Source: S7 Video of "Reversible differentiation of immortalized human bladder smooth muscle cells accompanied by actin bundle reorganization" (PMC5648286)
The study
The authors made a human bladder smooth muscle cell line, hBS11, by adding mutant CDK4, cyclin D1 and telomerase to primary cells. They switch it between growth medium and a low-serum differentiation medium, and examine its markers, actin, calcium signals and mechanical behaviour.

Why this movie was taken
It tests live cells kept for 12 days in differentiation medium; a companion movie shows cells at day 6. On day 9 the cells were loaded for 2 h with SiR-actin, a far-red fluorescent probe that binds filamentous actin (shown in grey), then returned to probe-free medium. On day 12 they received A23187 (5 µM), a calcium ionophore that raises calcium inside cells. Single-panel epifluorescence time-lapse, 21 frames, 30 s apart according to the movie caption (a related figure legend says 5 s), for 10 min starting at A23187 addition. No clock or scale bar is visible in the frames supplied.

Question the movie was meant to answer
Does raising calcium with A23187 change the actin bundles or the shape of these cells, and if so when and in which cells?

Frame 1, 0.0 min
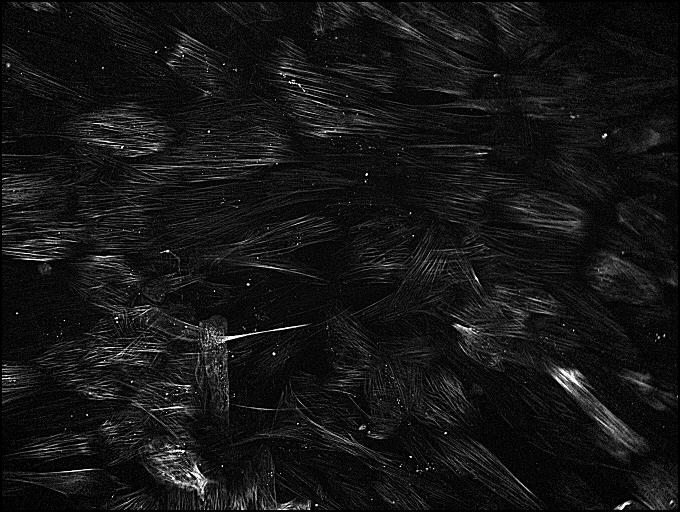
These are human bladder smooth muscle cells after 12 days in low-serum differentiation medium, and their main working parts here are bundles of filamentous actin, labelled by SiR-actin. In smooth muscle, calcium binds calmodulin and activates myosin light-chain kinase; phosphorylated myosin then pulls on actin anchored at adhesions and dense bodies. A23187 carries calcium across membranes without needing receptors, so it asks whether the contractile machinery itself can respond. Shortening would show as bundles sliding, buckling or drawing cell ends inward, but well-anchored cells could raise tension with little change in shape. Very high calcium could also promote actin severing.

At ionophore addition, the cells form a crowded layer, mostly filled with long, nearly parallel stress fibres that share a direction with their neighbours and switch direction between patches. Straight fibres suggest an anchored network under resting tension, though force is not measured. The cells are not uniform: some carry dense, bright bundles, while a strap-shaped cell lies across its neighbours with mottled, less bundled actin, beside a bright, tapering process. The scattered puncta are probably actin aggregates or probe retained since day 9. With only F-actin labelled, many cell borders are unclear. This frame is the baseline; no response can be judged yet.

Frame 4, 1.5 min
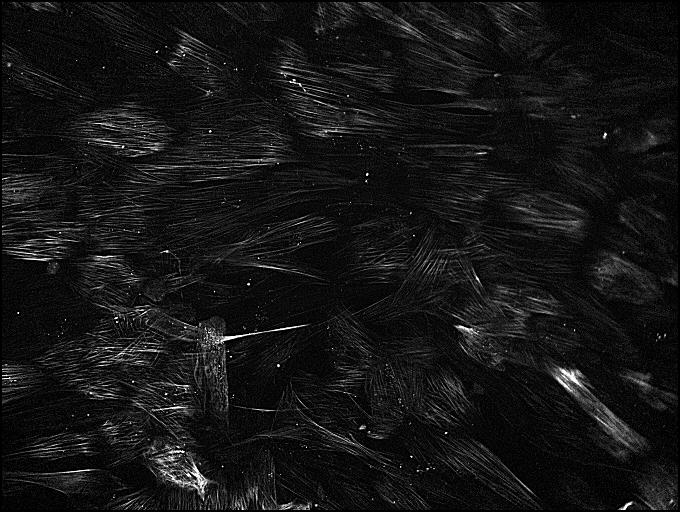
In the first 1.5 min of ionophore exposure, nearly all the smooth muscle cells hold their shape, but a slow pull has begun around the strap-shaped cell. From about 1.0 min the strap cell and the edge of the neighbour it lies against creep together, away from the tapering process, by less than a tenth of the strap's width. The motion is small but local, since the rest of the layer stays still once its slight common drift is allowed for. Elsewhere the stress fibres stay straight and parallel, with the same patchwork of directions, and neither buckle nor shorten. The tapering process stays taut.

Two small bodies also move: a faint round body at the left slides about its own width toward its neighbours, and a punctum below the tapering process travels. Both are probably loosely attached debris or probe-containing vesicles, since the adjacent fibres do not move with them.

A23187 usually raises calcium within seconds to a few minutes, but calcium is not reported here. It may still be rising, or myosin may already be raising tension against firm anchorage without visible shortening.

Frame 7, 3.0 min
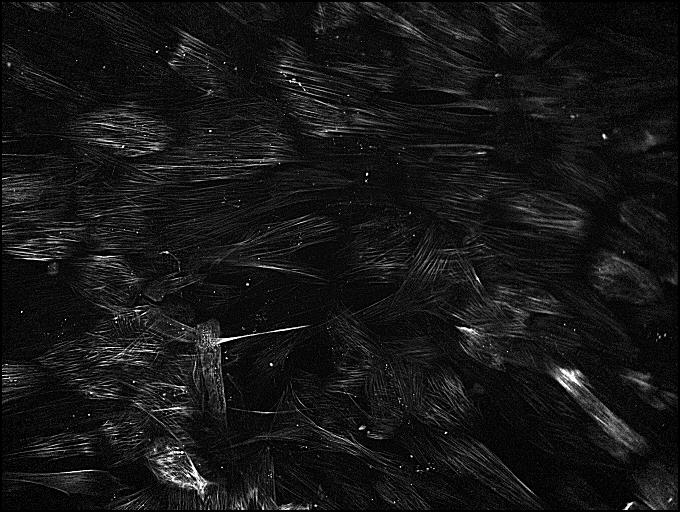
The neighbour beside the strap-shaped cell now appears to be contracting and dragging the strap with it. The strap keeps creeping away from the tapering process at a steady pace, and by 3.0 min it has gone nearly a fifth of its own width. The neighbour's fibres next to it travel the same way almost as far, while fibres deeper in the neighbour move less, and those about three strap-widths in do not move. Actin that gathers toward a still point inside the neighbour is what shortening there would produce; drift of the whole field would not.

The tapering process stays straight and lengthens slightly, because its base follows the strap cell while its tip stays put. A thin fibre farther along the same edge also follows it. Both are therefore probably attached to the strap cell and being stretched, not doing the pulling.

Calcium-driven myosin contraction is the likely source of the pull, although lost adhesion under existing tension would look similar. Elsewhere most straight bundles neither buckle nor break down, so any added tension there is still held by firm anchorage.

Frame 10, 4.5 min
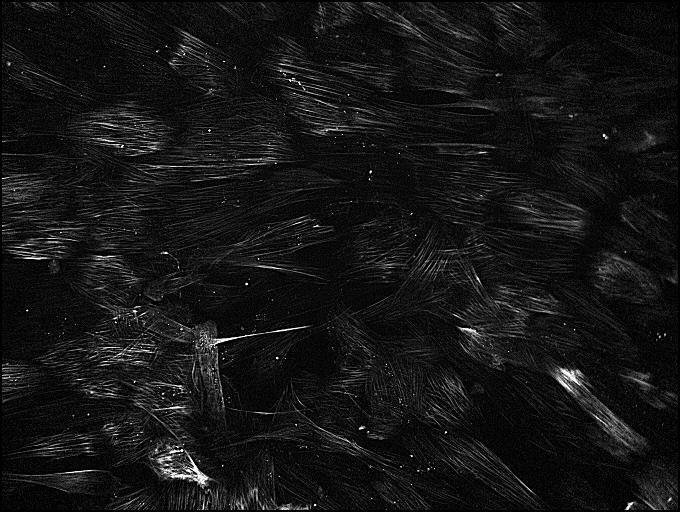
The pull spreads beyond the strap-shaped cell and its neighbour: fibres in many parts of the layer now creep slightly, including a wide band in the upper centre, before any cell there visibly lets go. A neighbour with dense, bright actin bundles, just beyond the strap's far end, is the first to give way. Its margin facing the strap draws in a little, then in the last 30 s its pointed tip snaps back toward the cell body and blunts, uncovering more of the bundles next to it. A fan of fibres farther up may also be bunching at its tip, but only the last frame suggests this.

The strap cell keeps moving slowly away from the tapering process, whose straight shaft stretches a little more between its fixed tip and moving base. The dense cell keeps its bright actin while its end retracts, which fits myosin pulling a weakly held end free better than wholesale filament severing. Calcium-activated contraction is probable, though calcium, myosin and adhesions are not labelled.

Most of the layer still shows straight fibres: the cells are straining, but few visibly change shape.

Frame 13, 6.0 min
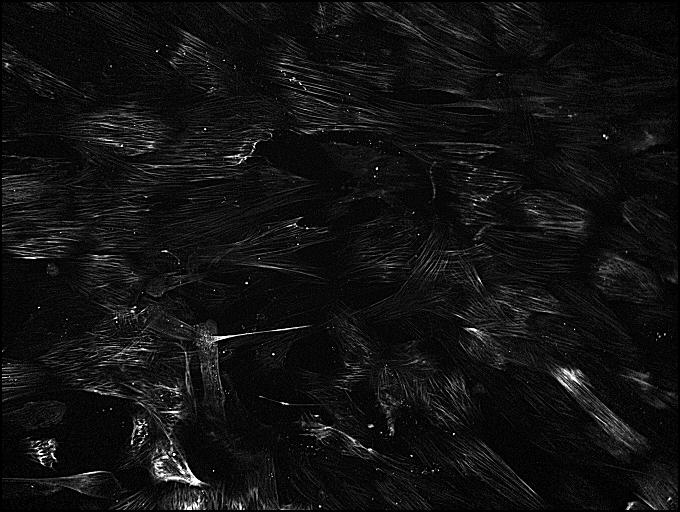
Several cells now lose their hold and contract abruptly, so the response spreads to scattered parts of the layer. By 5.0 min, one end of an upper-central cell has pulled back, opening a gap; its margin then draws in more slowly, crumpling into a bright, scalloped edge. In the lower left, a cell with long parallel fibres starts retracting at one end, then collapses within 30 s into a compact patch of kinked bundles. A lower-central cell drops one end by 5.5 min, and a right-central cell starts to compact.

The strap cell's pulling neighbour also parts from it: a gap with a bright rim opens between them by 6.0 min, and the strap, which had moved about a third of its width by 5.5 min, starts back. This fits release of the neighbour's pull. The thin fibre on the strap's other edge breaks free between 5.0 and 5.5 min and recoils, so it was under tension, and the fan beside it has bunched up by 6.0 min.

The bundles compact rather than vanish, which favours calcium-activated myosin overcoming adhesion over wholesale severing, although adhesion loss could release existing tension. Many cells, especially farther right, keep straight fibres.

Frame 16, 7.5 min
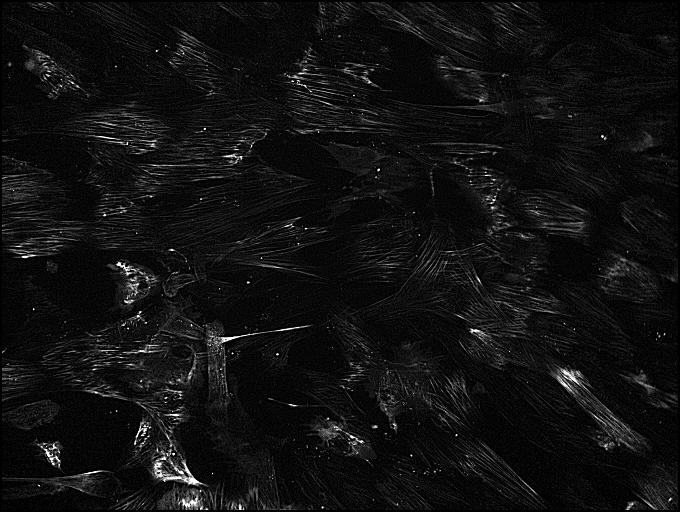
Contraction with loss of hold keeps recruiting cells, each on its own schedule. Above the strap-shaped cell, a cell with parallel fibres releases its outer side by 6.5 min and shrinks to a triangle, then compacts into a knotted patch. An upper-left cell bunches between 6.0 and 7.0 min; the right-central cell narrows further, the cell below it lets go by 7.0 min, and a left-centre cell starts to part by 7.5 min. Near the top, fibres intact at 7.0 min have parted by 7.5 min, with retracted actin on both sides; one cell may have torn or two may have separated. The first rounded bulges, probably blebs, appear by 7.0 min on the upper-left cell and on the bunched fan.

The strap moves back toward the tapering process in steady steps from 6.0 to 7.5 min, and the process shortens but stays straight. This recoil after the neighbour's release supports the neighbour, not the strap, as the earlier puller. The strap-facing half of that neighbour meanwhile loses its parallel fibres to a diffuse, mottled signal, so local actin disassembly, or loss of order once tension falls, is plausible.

The staggered collapse fits myosin exceeding anchorage at different times, although adhesion loss alone remains possible.

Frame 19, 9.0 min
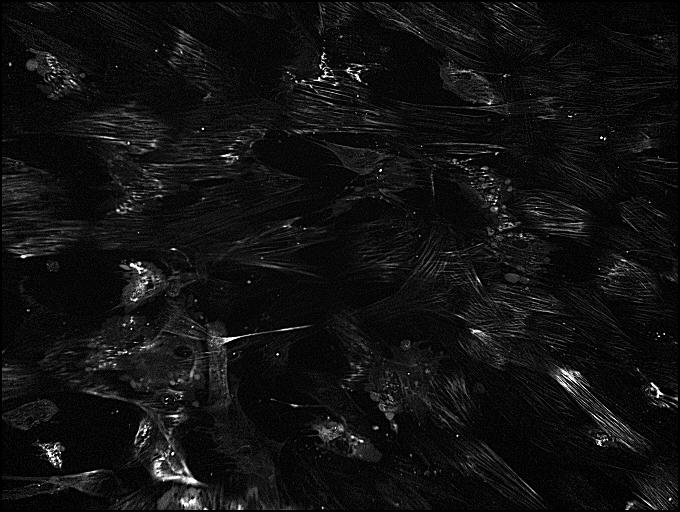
Blebbing, until now seen on few cells, becomes widespread among the contracted ones. Rounded, faintly labelled bulges enlarge or appear around the bunched upper-left cell, along the retracted right-central cell and around the lower-central cells, becoming clearest at 8.5-9.0 min. Blebs form when membrane separates from its cortex; myosin-driven pressure could push them out, and sustained high calcium may weaken the attachment, for example through calpain. They probably signal calcium overload rather than ordinary contraction.

In the cell beside the strap, the half that had already lost its parallel fibres stays diffuse and mottled and gains bulges at its margin, while its outer half breaks up only partly and keeps some aligned fibres. Actin disassembly is therefore local within the cell, and the earlier case against severing cannot cover every cell; slight defocus at 9.0 min may exaggerate it.

Contraction still recruits cells: one at the right edge collapses into a bright knot, and the left-centre cell finishes bunching by about 8.5 min. The strap and its process settle by about 8.0 min, suggesting their pulls are balanced. Many neighbours retain straight bundles.

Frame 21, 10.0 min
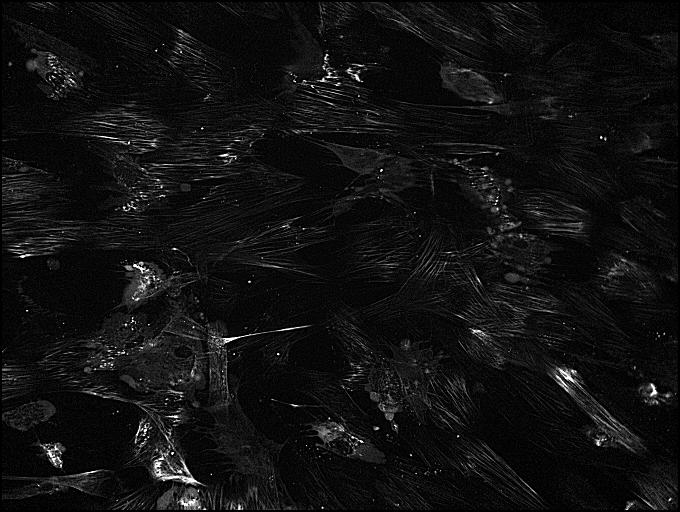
By 10 min, few new cells are recruited, and those already affected keep rounding up, blebbing and losing organised actin. The collapsed right-edge cell pulls in most of its remaining strands by 9.5 min and rounds into a compact knot, consistent with actomyosin contraction after anchorage fails. A rounded bulge becomes distinct by the bunched left-centre cell, and those around the cell beside the strap persist.

That cell still shows diffuse signal instead of parallel fibres, although nearby bundles are now sharp, so defocus alone does not explain its loss. Calcium-activated severing, for example by gelsolin, is possible, as is filament release after tension collapses. The upper-right retracted cell also becomes smoother; dimming bundles farther right are less certain because focus softens there.

The strap and its process stay balanced, and many cells retain straight bundles. Over 10 min, the response is therefore delayed, staggered and cell-specific; without calcium readout or an untreated comparison here, calcium-driven contraction remains the probable cause.

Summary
These differentiated bladder smooth muscle cells hold tension in actin stress fibres anchored to the substrate and perhaps to neighbours. Calcium entering through A23187 should activate myosin via calmodulin and myosin light-chain kinase, so cell shape depends on pull versus anchorage. The first sign is a slow pull: from about 1.0 min the strap-shaped cell is drawn toward the cell beside it, whose fibres move with it, and by 4.5 min small displacements have spread to about a third of the tracked layer. A densely bundled cell then draws in its tip. Between 4.5 and 7.5 min scattered cells lose their hold and collapse, some within 30 s, leaving gaps and compact, kinked actin. When the cell beside the strap parts from it, by 6.0 min, the strap moves back, which fits release of a pull. That cell's strap-facing half loses its parallel bundles by 7.0 min. Blebs appear from 7.0 min and become widespread by 9.0 min. By 10 min few new cells respond. The sequence fits calcium-driven contraction overcoming adhesion, followed in some cells by calcium overload. Calcium, myosin and adhesions were not measured.

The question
Yes for this movie: actin bundles and cell shape clearly change after A23187, slowly at first and abruptly from about 4.5 min, in a subset of cells. The actin pattern is rearranged in about 46% of the bundle-bearing area by 10.0 min, but in only about 22% of the right-hand third. The 0.0 and 3.0 min frames show a largely unchanged layer; 6.0 min shows the opened upper-central gap and collapsed lower-left cell; 7.5 min shows more compacted cells, including one above the strap; 10.0 min shows blebs and lost bundles. In the companion movie, cells at day 6 of differentiation given the same ionophore change in only about 1% of such area, so imaging and SiR-actin alone are unlikely to explain the collapse, and the response seems to depend on maturity. Neither movie has a vehicle control, pre-addition frames or a calcium readout, so contraction cannot be separated from adhesion loss. Twenty-one frames at 30 s make up the stated 10 min, so the 30 s interval is probably right and the 5 s in the legend an error.

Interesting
1. Neighbouring cells collapse minutes apart or not at all, although A23187 needs no receptor. Anchorage, myosin content or calcium load may set a threshold for each cell; the contrast with day 6 suggests that contractile maturity matters. The staggering is clear; its cause is not. Imaging calcium, traction force and paxillin together, with and without a myosin inhibitor, would test this.

2. Blebs follow contraction rather than preceding it, for example in the upper-left and right-central cells. They could reflect myosin pressure, calpain cutting membrane-cortex links, or early injury. I am fairly sure of the order, unsure of the mechanism. Blebbistatin, calpain inhibitors, a death dye and ionophore washout would separate these.

3. The cell that seems to pull the strap later loses the bundles in its strap-facing half, after parting from it, while its outer half keeps many aligned fibres. Gelsolin-type severing is possible, but so is filament release after tension falls; I have low confidence in either. In other mammalian cells ionophore triggers an actin reset that starts within seconds, reverses within about 5 min and largely spares stress fibres (PMC5140269); the loss here is later and lasts to the end of the movie, so it is probably a different process. Gelsolin knockdown and fixed phalloidin staining would help, and would check whether SiR-actin, which can stabilise filaments, alters the response.

